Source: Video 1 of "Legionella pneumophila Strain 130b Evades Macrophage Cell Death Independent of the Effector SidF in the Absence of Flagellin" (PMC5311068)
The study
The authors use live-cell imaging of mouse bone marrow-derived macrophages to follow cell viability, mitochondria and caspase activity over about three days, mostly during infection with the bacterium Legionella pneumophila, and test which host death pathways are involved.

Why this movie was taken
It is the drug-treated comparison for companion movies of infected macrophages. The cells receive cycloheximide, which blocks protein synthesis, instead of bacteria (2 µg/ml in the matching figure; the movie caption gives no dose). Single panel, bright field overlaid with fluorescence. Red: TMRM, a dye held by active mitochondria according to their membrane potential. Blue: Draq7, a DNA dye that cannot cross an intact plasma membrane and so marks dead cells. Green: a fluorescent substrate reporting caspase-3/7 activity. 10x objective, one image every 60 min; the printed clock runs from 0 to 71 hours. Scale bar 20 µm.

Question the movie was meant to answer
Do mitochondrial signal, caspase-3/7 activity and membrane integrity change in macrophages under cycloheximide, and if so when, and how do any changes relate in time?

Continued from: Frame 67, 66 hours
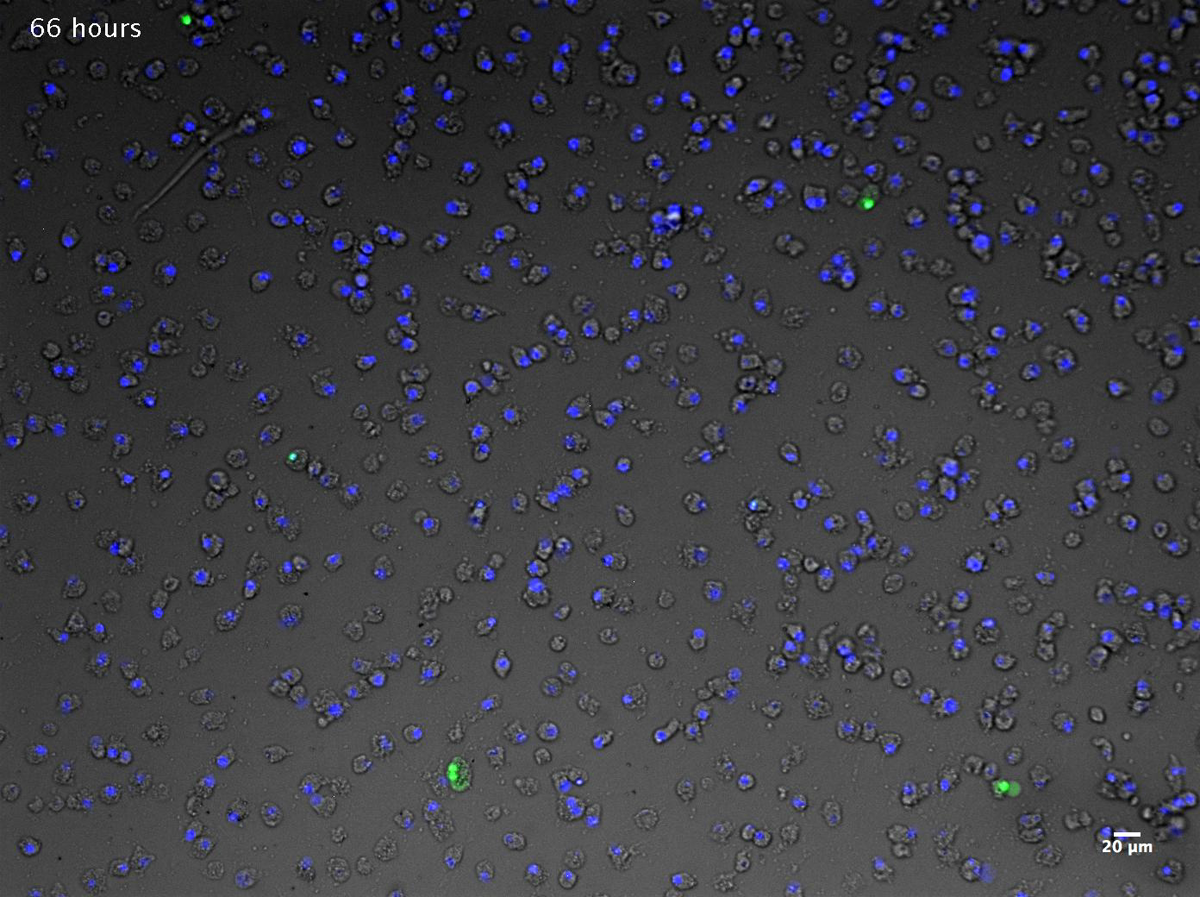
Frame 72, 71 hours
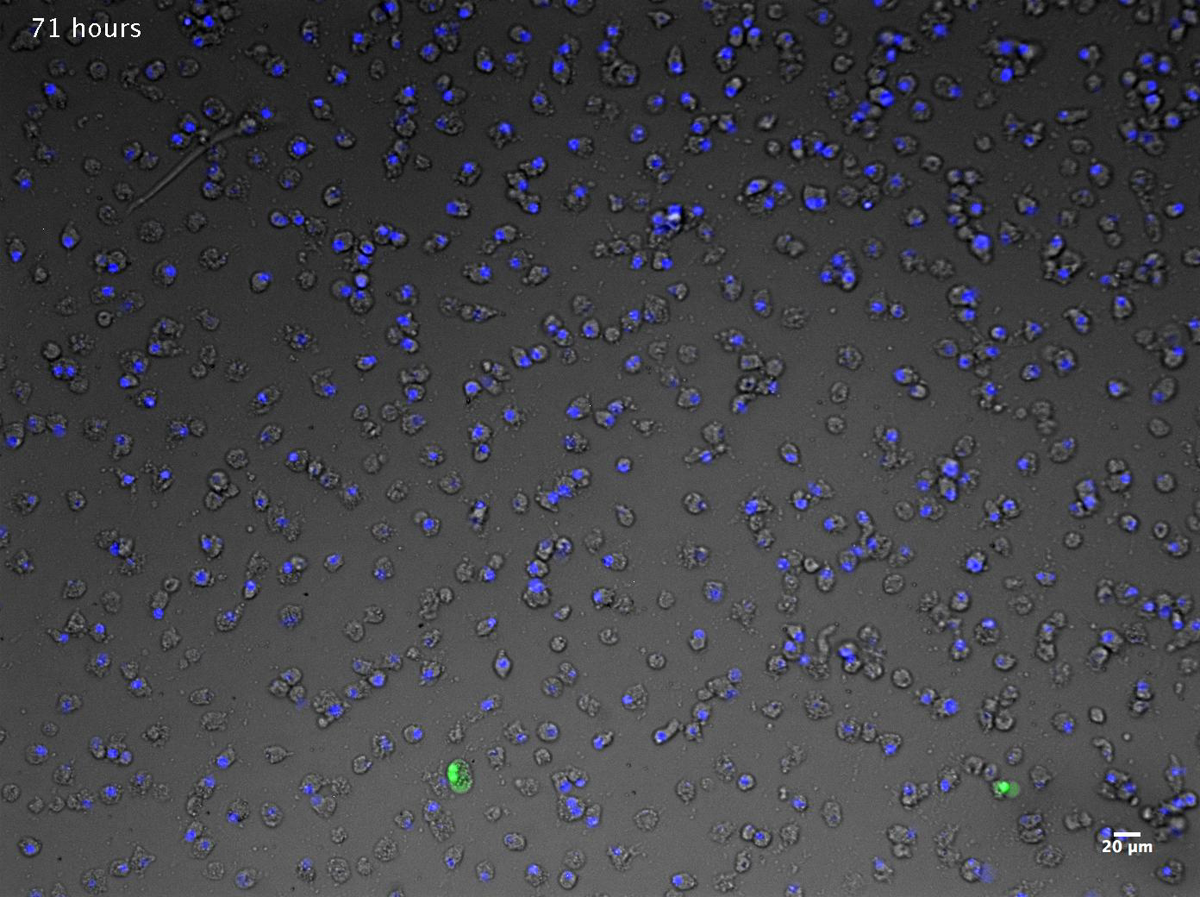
Apoptosis has almost run to completion: no new macrophage activates caspase-3/7 over these five hours, while cells already committed lose membrane integrity. Of the four strongly caspase-positive cells at 66 hours, the longest-lived, positive since about 39 to 42 hours, keeps its signal at 67, is small and mixed at 68 and Draq7-marked by 69, so its membrane held for more than a day and then failed within an hour or two. Another dims sharply by 67 and leaves a small, weakly Draq7-stained remnant. The two mixed cells also end with Draq7 alone, one within about an hour and the other over three to four, so loss of caspase product is gradual in some cells.

Two macrophages remain caspase-positive without clear Draq7, thirteen to fourteen hours after activation. In the larger, granular one, signal concentrates in two lobes, perhaps condensed nuclear fragments if the cleaved dye binds DNA.

Overall, contracting macrophages lose TMRM before or as caspases become detectable, and membrane failure follows after hours. Without an untreated control here, the movie alone cannot prove cycloheximide drives the wave. No living phagocytes are evident, which may be one reason why corpses remain.

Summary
Macrophages survive while their mitochondria hold a voltage, effector caspases stay inactive and the plasma membrane stays sealed. Under cycloheximide, short-lived survival proteins such as Mcl-1 probably decline, as in another mouse myeloid line, where Mcl-1 loss is rapid and death needs Bax or Bak [PMC5091851]; the movie does not measure them. At 0 hours most cells are spread, many hold TMRM, and very few carry death markers. Visible TMRM almost vanishes by 4 hours, after a brief rebound at 3, without loss of shape or membrane integrity. Isolated apoptosis gives way to wider caspase-3/7 activation from about 5 hours. By 15 hours nearly forty cells are caspase-positive and about sixty Draq7-positive, though many remain spread. New activations peak at about forty an hour between 21 and 26 hours, and by 39 hours Draq7-stained corpses dominate. The last two spread macrophages followed round up at 51 to 52 and 55 to 56 hours. By 71 hours only two cells are clearly caspase-positive, among uncleared corpses. Cells thus commit at very different times, then run a similar sequence: contraction with briefly visible TMRM in some, TMRM loss, caspase activation, membrane failure.

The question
Yes, all three readouts change. Caspase-3/7 activity comes before Draq7 entry: about nine in ten caspase signals begin at sites without Draq7, and most of those sites gain it later, typically after two hours early in the movie and four to five hours for cells activating from 15 to 35 hours. Caspase-positive cells are most numerous around 24–34 hours, whereas Draq7-positive cells accumulate and predominate from about 30 hours. Caspase signal fades as Draq7 appears, probably through leakage.

TMRM changes in two ways. The early population-wide fading, with its 3-hour rebound, also occurs in the infected companion cultures, so it says little about the drug. From 12 to 40 hours, mostly at steady focus, individual macrophages show TMRM for one to three hours as they contract, lose it, and usually become caspase-positive within about five hours, typically two. Mitochondrial failure thus comes before or with caspase activation in most cells that can be traced; a few show no clear caspase signal. Without an untreated control, cycloheximide cannot be proved the cause from this movie alone.

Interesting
1. Membrane failure follows caspase activation after one hour in some macrophages and more than a day in one, and the usual lag lengthens as the culture ages. Many cells swell first. Gasdermin E contributes to secondary necrosis in drug-treated mouse macrophages [PMC6797504], and translation block may itself limit executioners such as gasdermin E or NINJ1. The variation is well supported, the cause a guess. Track single cells lacking gasdermin E or NINJ1, with faster imaging.

2. TMRM reappears in contracting macrophages whose spread neighbours show none, then disappears before caspases become detectable. Contraction may concentrate dye-loaded mitochondria, voltage may rise briefly, or dye export may fail. I am confident of the sequence, not of the cause. Some cells, such as the spindle-shaped one that rounds at 52 hours, contract hours before caspase signal without visible TMRM. Image at five-minute intervals with a volume marker and a cytochrome c reporter, with and without a caspase inhibitor.

3. Early corpses persist beside spread macrophages, although macrophages normally engulf dying cells. Blocked translation may impair engulfment or digestion, or the cells may be too poorly motile. Persistence is clear; impaired clearance is uncertain without a control. Feed pH-sensitive-dye-labelled apoptotic cells to treated and untreated macrophages before the death wave.

